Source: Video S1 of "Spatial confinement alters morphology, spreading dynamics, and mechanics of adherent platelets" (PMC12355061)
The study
The authors print fibrinogen onto glass by microcontact printing, either as lines about 4 µm wide or as a fully covered area, and use optical microscopy and scanning ion conductance microscopy to study platelets placed on each. Glass without fibrinogen is passivated with PLL-g-PEG to reduce adhesion.

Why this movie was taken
It is the full time-lapse behind the example image sequence in the part of the study on spreading dynamics. Washed platelets from healthy donors, activated with thrombin, are filmed live. Left panel, "Confined": line-patterned fibrinogen. Right panel, "Control": fully covered fibrinogen. Grey is phase contrast (100× oil objective). Red is fluorescent (Alexa Fluor 594) fibrinogen, imaged once before the sequence and overlaid, so it marks the coated area and does not report changes over time. One image every 15 s; the printed clock runs from 0 to 45 min. Scale bars 5 µm.

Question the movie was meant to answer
How do the shape, size and orientation of a platelet change over time on a narrow fibrinogen line, and on a fully coated surface?

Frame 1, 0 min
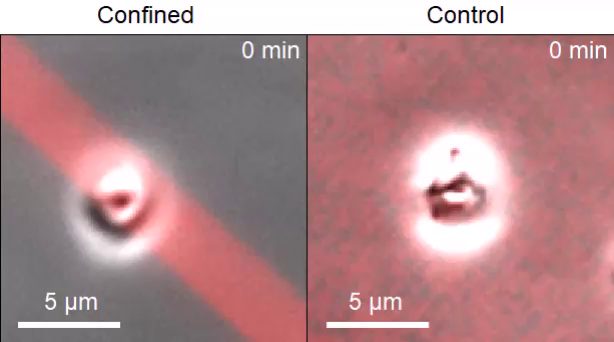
Each panel holds one human platelet, a nucleus-free cell fragment whose discoid shape is normally kept by a microtubule ring and a spectrin-actin membrane skeleton. From other work, thrombin acts through PAR1 and PAR4 to raise calcium, start actomyosin contraction and granule release, and switch integrin αIIbβ3 to its high-affinity state. The integrin then grips immobilised fibrinogen and links it through talin to actin, whose polymerisation pushes out filopodia and lamellipodia; in a vessel, this flattening helps platelets seal a wound. The experiment asks what happens when the ligand is limited to a strip about as wide as the platelet, bordered by passivated glass that offers integrins little to hold, compared with ligand in every direction.

Both platelets are still compact and have barely begun to spread. Their strong phase halos indicate thick, rounded bodies, only about 3 µm across, and neither shows a clear lamella or filopodium, though the halo could hide thin ones. The control platelet has the stronger halo, so it is probably taller or less firmly settled. The confined platelet sits across one edge of its line, partly over passivated glass, and has no obvious long axis yet, so any alignment with the line must develop later.

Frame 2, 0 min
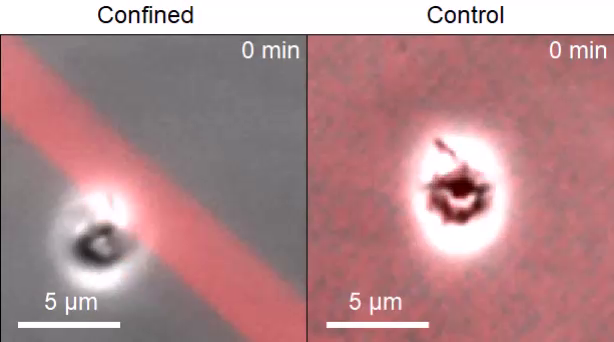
The confined platelet is not yet anchored. Within a single 15 s step its body shifts roughly 2 µm off the fibrinogen and now lies mostly over passivated glass, with only its near side reaching the line. That is fast for active crawling, so it is probably a loosely held platelet swinging or drifting in the medium before enough αIIbβ3-fibrinogen bonds have formed. A faint streak in the halo points toward the line and may be a filopodial tether, but the halo makes this uncertain.

The control platelet stays in place and begins to change shape: its body outline has become scalloped with short spikes, and a thin process about 1.5 µm long projects from one side. This fits early filopodia built from bundled actin, which would let the platelet probe for ligand, here available all around it. The small dark speck on that side earlier may have been the same process, seen out of focus. Neither platelet shows a lamella yet, and both bodies remain thick.

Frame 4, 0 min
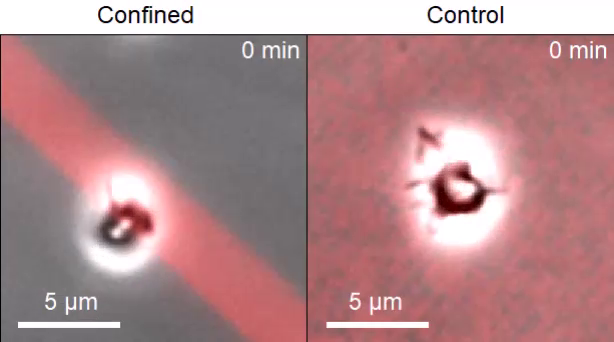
The confined platelet gains a hold on the fibrinogen. It puts out a short process, under 1 µm long, toward the near edge of the line, and its body then moves about 1.5 µm in that direction, so roughly half now overlies the ligand. This order strengthens the earlier idea of a filopodial tether: αIIbβ3 at the tip may have bound fibrinogen, and actomyosin contraction then reeled the body in. Drift on a flexible tether could give the same step, because this platelet has already moved this far passively. It is still compact, with no elongation along the line.

The control platelet stays put and adds filopodia, with thin spikes now reaching out from opposite sides of its body. Its first process has become kinked or forked near the tip, and its link to the body is hard to see, probably because the filament is thin or has left focus. With ligand all around, the platelet probes in several directions, but no lamella fills the gaps between filopodia yet.

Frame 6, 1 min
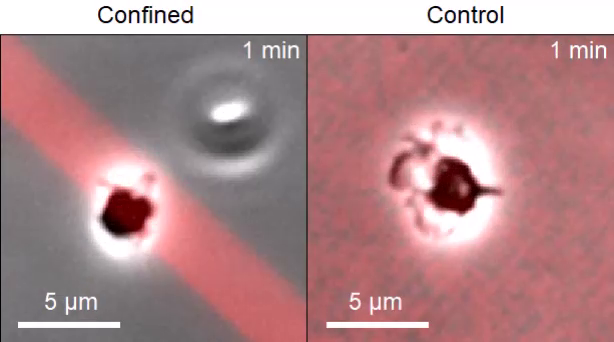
Both platelets now sit closer to their substrate. Each body's bright centre gives way to a darker interior, as expected if it settles or begins to flatten, though a small focus change could add to this. The confined platelet briefly draws its margin into two points, one reaching further over the fibrinogen, then becomes a compact, lobed body. It has shifted only about 0.5 µm, toward the ligand, and most of it now overlies the line. This smaller, one-way movement suggests more αIIbβ3 bonds are holding it, with actomyosin probably pulling it in. A second, out-of-focus object, probably an unattached platelet, drifts in over the passivated glass, so passive transport is still active here.

The control platelet strengthens its protrusions. One filopodium thickens at its base, while the opposite, forked process curls into an arc. Short dark fragments around that side may be filopodial tips or the first edge of a thin sheet, but no continuous lamella is clear yet.

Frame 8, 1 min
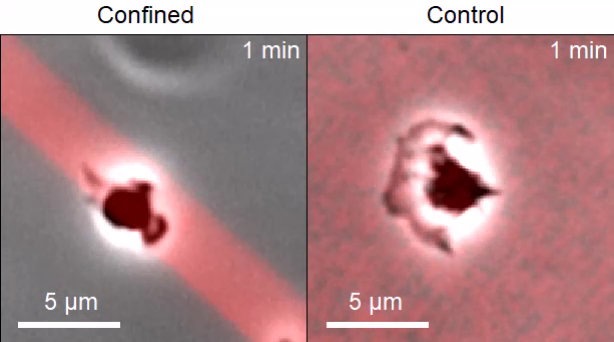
The control platelet moves from probing to spreading. The separate fragments beside its body thicken and join into a nearly continuous, scalloped rim about 2 µm out, wrapping roughly half the cell. This supports the earlier reading of a thin sheet's first edge: a lamella is probably filling the gaps between filopodia by Arp2/3-branched actin growth, with αIIbβ3 gripping fibrinogen beneath. The opposite filopodium has shortened into a broad-based point, so spreading starts lopsided even though ligand is available all around.

The confined platelet now extends several thin processes while its body barely moves, suggesting firmer anchorage. One process reaching across the line shrinks to a stub within about 15 s, while a forked process persists in one direction along the line and a looped one on the opposite side compacts into a small ring, perhaps a curled filopodium or lamellar edge. This may be an early bias along the line, but the body is not yet elongated. Another platelet briefly appears at the line's edge and then leaves that spot, so brief contact, if it occurred, did not hold it.

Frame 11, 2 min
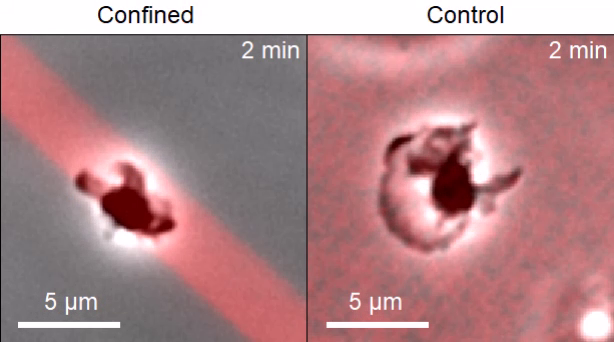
The control platelet turns its patchy rim into a coherent lamella. The scalloped edge smooths into a continuous arc about 2.5 µm from the body, and the lower spike is replaced by curved edge, consistent with branched actin filling the gaps between filopodia. The dark centre narrows as its upper side opens into irregular folds, so the body is probably feeding membrane and cytoplasm into the spreading sheet. The opposite side remains filopodial: its short point regrows to roughly 2 µm, so the earlier shortening was not lasting. An unattached platelet drifts across without dislodging the sheet.

The confined platelet holds its place on the fibrinogen while its protrusions broaden. The process in one direction along the line gains a thick, dark tip, and the opposite ring opens into a small flap, probably early lamella. Its body begins to lengthen roughly along the line, though a new cross-line process extends and curls into a broad lobe. Alignment is therefore still tentative, and αIIbβ3 can still find ligand across the strip's width.

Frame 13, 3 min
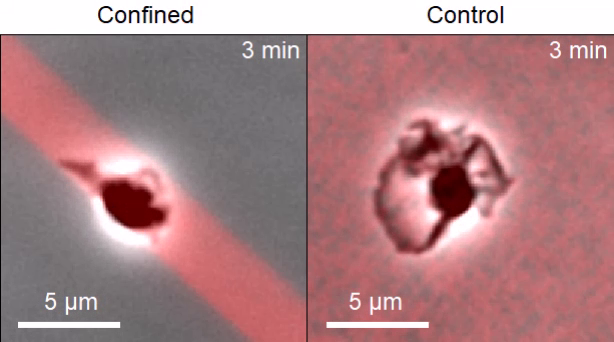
The control platelet begins spreading on its formerly filopodial side. The lateral filopodium first shortens and thickens at its tip, then a thin web with a nearly straight edge spans the gap to a neighbouring upper process. This supports the earlier idea that filopodia act as struts: branched actin probably fills between them, with edge tension pulling the margin straight. The first lamella holds its reach and joins the body along a taut, dark border, leaving a gap before the new web. Above, the sheet briefly stretches into points, then folds back into curled ruffles, so that edge is probably poorly anchored. The thick centre becomes rounder, possibly as organelles are gathered inward.

The confined platelet consolidates rather than expanding. Its cross-line lobe shrinks to a faint loop and the flap is largely absorbed into a thicker body, while the opposite process thins to a tapered spike about 2 µm long, roughly along the line. Losing the lobe strengthens the bias along the line, but the body has barely lengthened.

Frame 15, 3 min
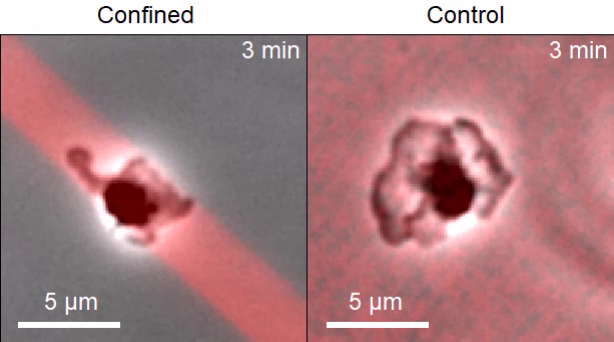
The control platelet closes gaps in its margin rather than reaching further out. Its curled upper ruffles unfold within about 30 s into a thin sheet continuous with the first lamella, while the opposite web rises to meet it. The folded edge was therefore not lost, and may have regained a hold on the fibrinogen. The total span stays near 7 µm, so branched actin is probably filling between existing outposts. The taut lower border buckles inward as a fainter sheet appears beyond it, suggesting that tension there eased. Only the side with the bright halo still lacks a clear lamella, and the thick body sends blunt ridges into the new sheet.

The confined platelet now extends at both ends, roughly along its line. Its spike swings closer to the line's direction, then ends in a rounded knob, probably a curled tip or small lamella. Opposite, a thin sheet with a dark tip advances about 1 µm over ligand. The thick body becomes rounder, so elongation is carried by protrusions, and a small loop still probes the line's edge.

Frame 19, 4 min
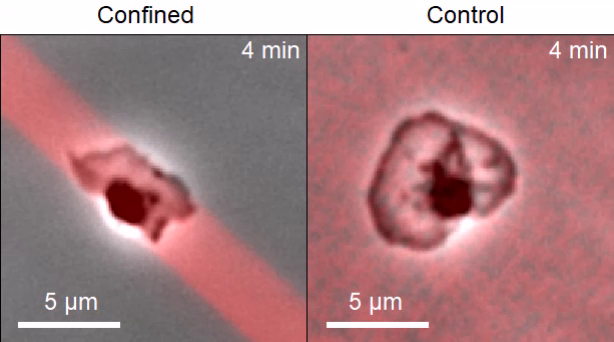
The confined platelet now makes its first continuous lamella, and the line's borders begin to shape it. The knob at one tip opens into a flap within about 15 s, supporting the curled-tip reading. Sheet then fills the space between the two ends, probably by branched actin growth. End-to-end length stays near 6.5 µm, so the platelet gains area rather than length. At the far border, its edge briefly overhangs the passivated glass by a fraction of a micrometre, then straightens nearly parallel to the line. Actin can probably push past the ligand, but without αIIbβ3 anchorage, tension draws the margin straight. A spike along the near border shortens and swings back over fibrinogen; the body's side facing bare glass forms no visible lamella.

The control platelet rounds off: its lobes and lateral point smooth into an almost closed rim, gaining only a few tenths of a micrometre. Its thick centre shrinks slightly as material probably enters the sheet, though a radial fold still marks the seam between the two lamellae.

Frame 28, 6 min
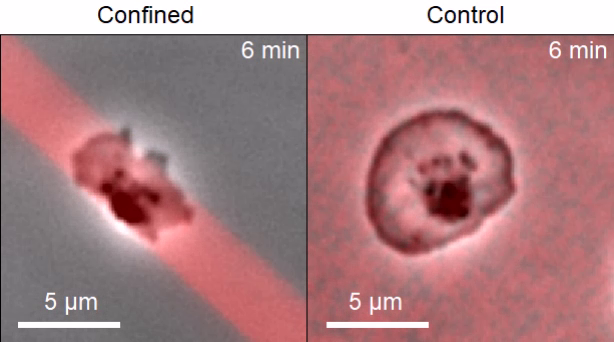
The control platelet completes its lamella. Within about 30 s, a straight margin bridges the last gap, on the haloed side, then bows slightly outward. This suggests edge tension first held a bridge taut and actin growth then pushed it out. The radial fold disappears even sooner, so the two sheets now act as one. The span reaches only about 7.3 µm, meaning spreading still mostly fills gaps. The thick centre sheds a stable arc of dark granular bodies, probably organelles or remnants of its ridges, beside a more compact core.

The confined platelet remodels without lengthening, at about 6.5 µm. One tip narrows to a spike, then broadens within about 15 s into a rounded, ruffled lobe over fibrinogen. Short processes cross both line borders; earlier ones vanish within about 30 s, while two new ones now reach over passivated glass. Actin can therefore probe there, but probably without lasting αIIbβ3 grip. The body's dark core shrinks and its halo weakens, consistent with flattening into the sheet.

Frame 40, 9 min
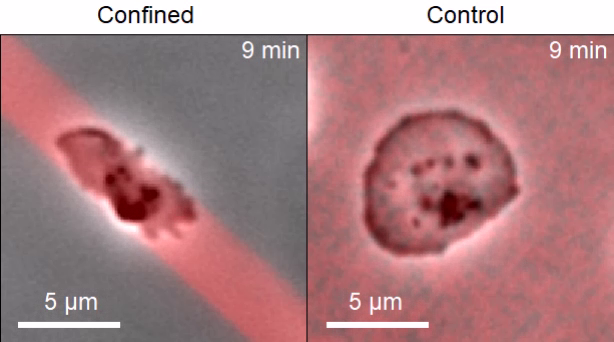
The confined platelet now converts its remodelling into elongation. Its upper tip advances along the fibrinogen, mostly within the first minute, taking end-to-end length from about 6.6 to 7.8 µm. The opposite end stays nearly fixed, cycling between a rounded lobe and short spikes. The gain then persists while the tip reshapes from jagged to a smooth, curved lamella. Meanwhile, processes repeatedly cross onto passivated glass, chiefly at the far border, and disappear or fold back within about 30 s. This supports the earlier reading that actin can push there, but without lasting αIIbβ3 grip only growth along the line is kept. The long axis now clearly follows the line, while the thick core stays at the near border and opens into a horseshoe.

The control platelet has nearly stopped widening, gaining about 0.3 µm, and now flattens internally. Its core breaks down to a smaller, irregular mass, and the granular bodies move apart into a row of separate dots, probably organelles or granules dispersing as the centre thins.

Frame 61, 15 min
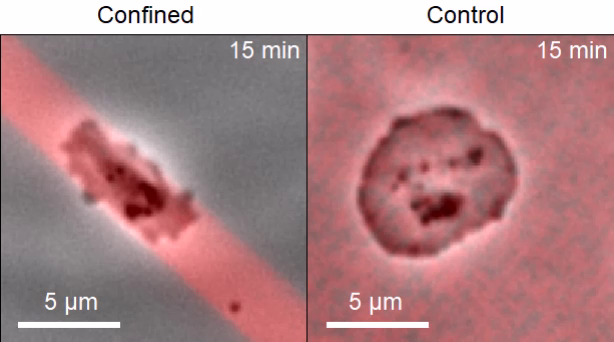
The control platelet has reached its spread area and now rearranges its interior. Its span holds near 7.7 µm while the margin still pushes and buckles locally: the point on its haloed side is absorbed into a rounder contour, and the upper edge becomes notched. The core does not keep dispersing, as the last note suggested. Its side lobe disappears into it or thins away by 12 min, and by 14 min neighbouring dark bodies join it in one oblong mass nearer the cell's centre. Actomyosin probably gathers granules or other organelles inward, although the row of separate dots stays apart.

The confined platelet keeps its length, about 7.5 µm, and conforms more closely to the line. Its curved upper tip turns ragged within about a minute and ends as a blunt front spanning most of the fibrinogen width. The horseshoe core becomes a band parallel to the line and moves off the near border, so internal contents now align too. Spikes and knobs still cross both borders, but none builds a lasting lamella there, consistent with αIIbβ3 grip being limited to the ligand.

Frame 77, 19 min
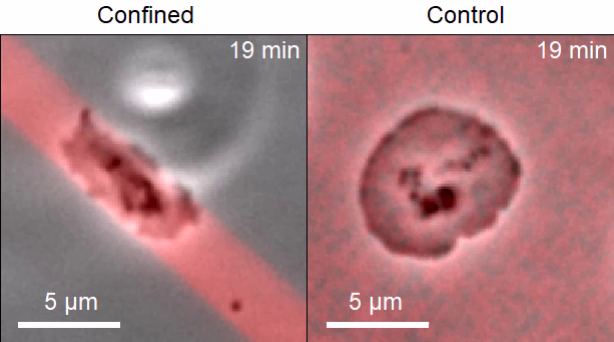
Both platelets hold their spread outlines while their edges and contents keep turning over, so a steady shape here does not mean an inactive cytoskeleton. The confined platelet stays near 7.5 µm long and aligned with its line. Its lower tip cycles through forked, pointed and blunt forms, and a knob over passivated glass disappears within about two minutes. A thin spike then rises from the upper tip at the line's border. Actin growth and retraction therefore seem roughly balanced, with lasting αIIbβ3 grip probably still limited to fibrinogen. The lower part of its core closes into a ring around a paler centre, then loosens, perhaps as organelles shift around a membrane compartment.

The control platelet briefly raises a point at its upper edge and later notches its lower margin, with little change in span. Its oblong core condenses late into two round bodies. The dots on one side become a chain leading to the core, so they no longer stay apart as noted earlier; the opposite cluster loosens into a string. Actomyosin or microtubule transport could drive this sorting.

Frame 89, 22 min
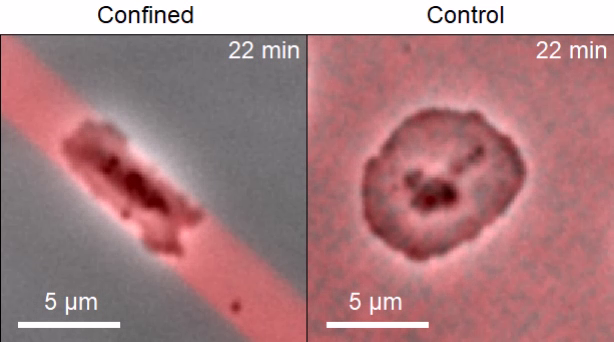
Both platelets hold their spread outlines while their contents continue to move inward. In the confined platelet, the core's ring collapses within about a minute, then straightens into a dense band parallel to the line, leaving one small dark body behind. Its interior thus lines up with the cell's long axis again, perhaps as actomyosin or microtubules gather granules along it. The upper spike retracts quickly into a broad edge. Knobs and flaps on the border nearer the core bulge over passivated glass, disappear and recur at nearly the same place; repeated actin pushing or small blebs could explain this, but neither gains lasting grip. The lower tip splits into two prongs, one adding a few tenths of a micrometre, still within its usual cycling.

The control platelet fills its lower notch within 15 s. A shallow step then forms on the opposite margin and smooths away within about a minute, with smaller steps recurring later, so local retraction and refilling keep trading places. Its chain of dots joins the core, which becomes one irregular cluster, so the two round bodies were temporary. The other string shortens into a compact rod, consistent with continued centralisation.

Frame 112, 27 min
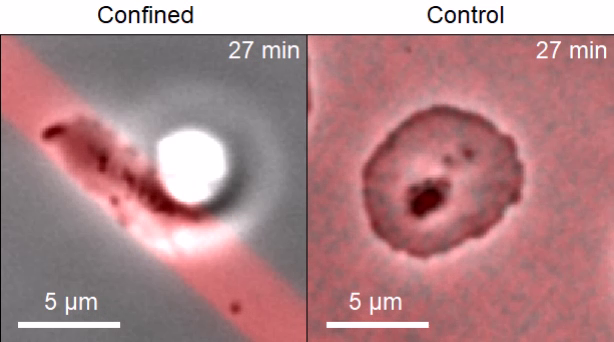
The confined platelet reaches further along the fibrinogen in one quick step. Its upper tip holds its position until nearly 25 min, while flaps bulge over passivated glass on both sides of the front, some for up to about a minute and a half. The flaps then fold back as the tip advances about 0.8 µm within 45 s, and the new reach is kept to 27 min, when the tip ends in a dark, narrow knob. The covered area hardly changes, so actin growth was probably redirected from the unanchored flanks to the front, where αIIbβ3 has fresh ligand. Over the same interval one lower prong shrinks to a fine spike, partly refills, then thins again. The core band stays aligned but breaks into beaded bodies by about 26 min, perhaps granules separating as the centre thins. A bright, rounded body about 3 µm wide, probably an unspread platelet, then drifts across from the other side of the line within 15 s, and its halo hides the lower tip; attachment is unproven.

The control platelet keeps its span while shallow steps come and go along its margin. Its core condenses into one compact mass, while the rod noted earlier separates into a few small dots, so not everything is gathered inward.

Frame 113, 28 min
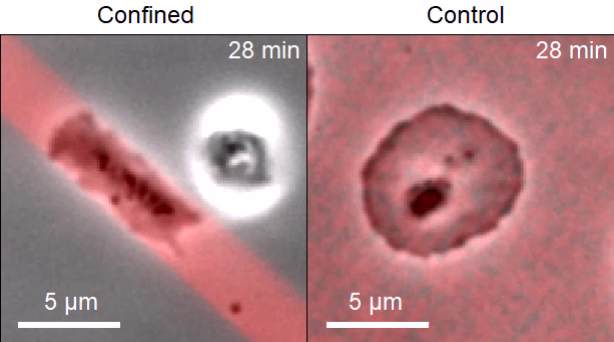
The visiting platelet does not stay with the confined one. Within 15 s it moves a little over 2 µm away, off the line's border, and its interior now resolves as an irregular body inside a strong halo. It has probably sunk toward the focal plane over passivated glass, still thick and unspread. Such a fast sideways move suggests drift with few or no lasting αIIbβ3 bonds.

The confined platelet is not visibly displaced by the encounter. Its lower tip, now unobscured, keeps two prongs: one short and pointed along the border nearer the core, the other a fine spike over fibrinogen. The upper knob has folded back into a broad, blunt front, giving up about half a micrometre of the recent advance, so that forward reach was only partly secured. Length remains near 8 µm. The beaded core stays in a row parallel to the line, perhaps granules still held along the long axis.

The control platelet holds its span; its core lengthens only slightly.

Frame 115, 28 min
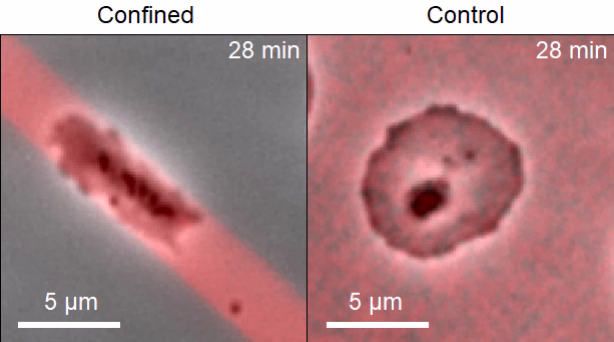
The visiting platelet leaves. It moves about 4 µm further from the line within 15 s and is gone from view 15 s later, its interior replaced by a bright, defocused glow as it goes, so it has probably lifted off the focal plane. This supports the drift reading: the settling seen earlier did not become attachment, as expected if PLL-g-PEG leaves αIIbβ3 little to grip. A weak tether that broke cannot be excluded.

The confined platelet stays put, with its length near 8 µm and its beaded core still parallel to the line. This contrast suggests that bonds to fibrinogen, not simply contact with the surface, are what hold a platelet here. Its upper front turns from fairly smooth to ragged, and the fine lower spike gains a broader base, both within its usual edge turnover.

The control platelet also keeps its span. A shallow step forms on its upper margin, probably a local retraction, and its core becomes slightly more compact.

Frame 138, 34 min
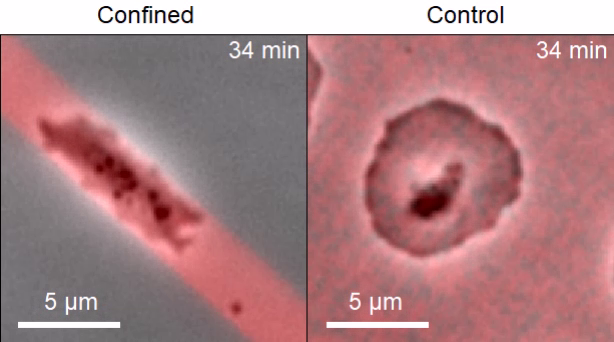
The confined platelet again reaches along the fibrinogen. Its upper front is smooth and rounded at 31 min, turns ragged within a minute, then pushes out a tapered point along the border farther from its core by 34 min. The gain is roughly 0.6 µm, mostly in the last two minutes, so actin growth there again outpaces retraction; earlier reach was partly lost, so it may not last. The lower spike fills out into a short, blunt lobe with little net advance. A knob over passivated glass disappears within about a minute, and drifting platelets pass without attaching, both consistent with poor αIIbβ3 grip there. The beaded row loosens into two clusters of separate bodies, probably granules spreading as the centre thins.

The control platelet keeps its span near 7.7 µm while its upper margin notches, then smooths. The small dots that earlier seemed to escape centralisation line up and join the core as an arm, so gathering was delayed rather than incomplete, perhaps by actomyosin or microtubule transport.

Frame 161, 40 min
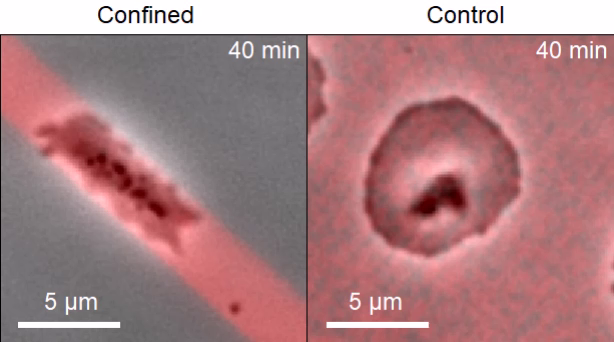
The confined platelet draws its contents back into line while holding the length it gained. The two clusters stay separate until about 38 min, then the gap between them closes and the bodies form a nearly single-file row along the fibrinogen by 40 min. The loosening in the last note was therefore temporary, and actomyosin or microtubules may be sorting the granules along the long axis. The upper front first broadens. A knob then pushes out to the border opposite the earlier point, its tip just over passivated glass, and folds back along the border after roughly a minute and a half, again consistent with poor αIIbβ3 grip there. The front rounds, then splits into short prongs, but keeps its reach to within a few tenths of a micrometre, so the recent advance has so far lasted.

The control platelet keeps its span, and its lateral point smooths away. Its core absorbs the arm by about 37 min, then reshapes into a two-lobed arch around a paler notch, so gathered organelles still shift locally.

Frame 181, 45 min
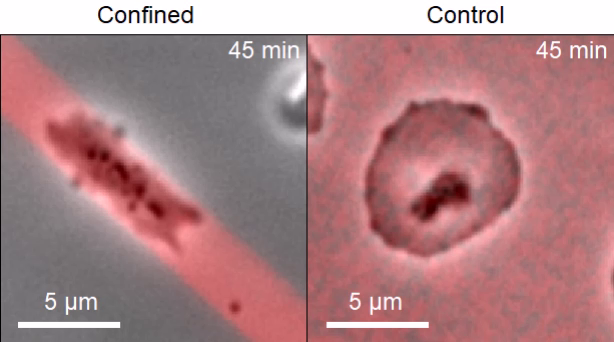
Both platelets end the movie in a dynamic steady state, with overall shape held while edges keep turning over. The confined platelet keeps its recent elongation, near 9 µm long and about 3 µm wide, slightly narrower than the line itself. Its upper front forms a lobe at the line's border by 42 min, loses it by about 44 min, then draws in its short prongs with little loss of reach; the lower prongs persist. New small knobs cross both line borders at the end, so actin still pushes outward, but no lasting lamella has formed there. This fits αIIbβ3 anchorage guiding growth along fibrinogen, although one cell cannot establish the rule. The granular row stays aligned, with a few bodies slipping aside. A defocused platelet passes its lower end without visibly displacing it.

The control platelet remains rounded, near 7.6 µm across. Small marginal knobs come and go, a step at its lower margin forms and fills within about a minute, and its upper edge ends ruffled and slightly flattened. Its core keeps its two-lobed arch to the end with almost no change in size or shape, so the gathering of organelles has probably reached its own steady state.

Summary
Thrombin-activated platelets spread by pushing actin protrusions outward and, probably, anchoring them through αIIbβ3 to fibrinogen. At 0 min both platelets were compact, about 3 µm across. The confined one first drifted over passivated glass, then regained the line within about a minute.

The control platelet extended filopodia and, from 1 to 6 min, filled the gaps between them with lamella, first on one side and then all round. In other work too, lamellipodia on fibrinogen start about 1 min after filopodia (PMC7281675). Its area reached about 40 µm² by 9–10 min and then crept up to about 43 µm².

The confined platelet formed a continuous lamella by about 4 min. Protrusions beyond the line repeatedly folded back, while growth along it was more often kept. It lengthened from about 6.5 to 7.7 µm by 9 min and, after further steps and partial reversals, to about 9 µm by 34–45 min. Its area stopped rising at about 9 min, so the later lengthening came with narrowing rather than more spreading.

Both margins kept turning over after spreading. Granules or other organelles gathered into one mass in the control but lined up along the confined platelet's axis. Actomyosin or microtubules may drive this sorting.

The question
On the line, the platelet changes from compact to elongated. Alignment is tentative at 2 min; the long axis is still about 15° off the line at 4 min, about 5° off by 9 min, and stays close to it until 45 min, when the cell is about 9 by 3 µm (aspect ratio near 4). On full coating, the platelet becomes rounded by 6–9 min at about 8.0 by 6.5 µm. This mild long axis keeps one direction until about 22 min, then relaxes to about 8.1 by 7.0 µm. The confined platelet covers roughly 40–50% of the control's area, despite being longer.

The 0, 2, 9 and 45 min frames show this. The movie answers clearly for these two platelets, but only partly in general: there is one cell per condition, and halos obscure early edges and the thin sheet along one side of the confined cell.

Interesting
1. Organelle layout follows cell shape: a beaded row on the line (45 min), a compact mass in the control. Cell geometry may set the transport axis. The layouts are clear; the cause is unknown. In other work, confinement on printed patterns rearranged platelet actin but not tubulin (PMC3197646), which slightly favours actomyosin. Label granules and microtubules, then inhibit myosin II or depolymerise microtubules, across many cells.

2. Knobs and flaps keep crossing onto passivated glass but mostly vanish within about 30 s, the longest-lasting group within about 1.5 min, sometimes recurring at the same place. Platelets elsewhere also extend and retract filopodia over blocked glass (PMC3197646). Actin pushing may not need local ligand, whereas lasting reach does. I am fairly confident of the turnover, less so that these are actin protrusions, because blebs could look similar. Image F-actin and talin live, and block αIIbβ3.

3. Lengthening is stepwise and uneven: the upper tip advances in short bursts (about 7–8, 25 and 34 min; the first two took about a minute or less) while the lower end mainly cycles. At 25 min the burst follows the folding back of flaps on both sides of the front, at nearly constant area, as if growth were redirected. This could reflect internal polarity or uneven fibrinogen. Confidence in the cause is low from one cell. Track both ends in many cells against local fibrinogen intensity, with traction measurements on patterned soft gels.

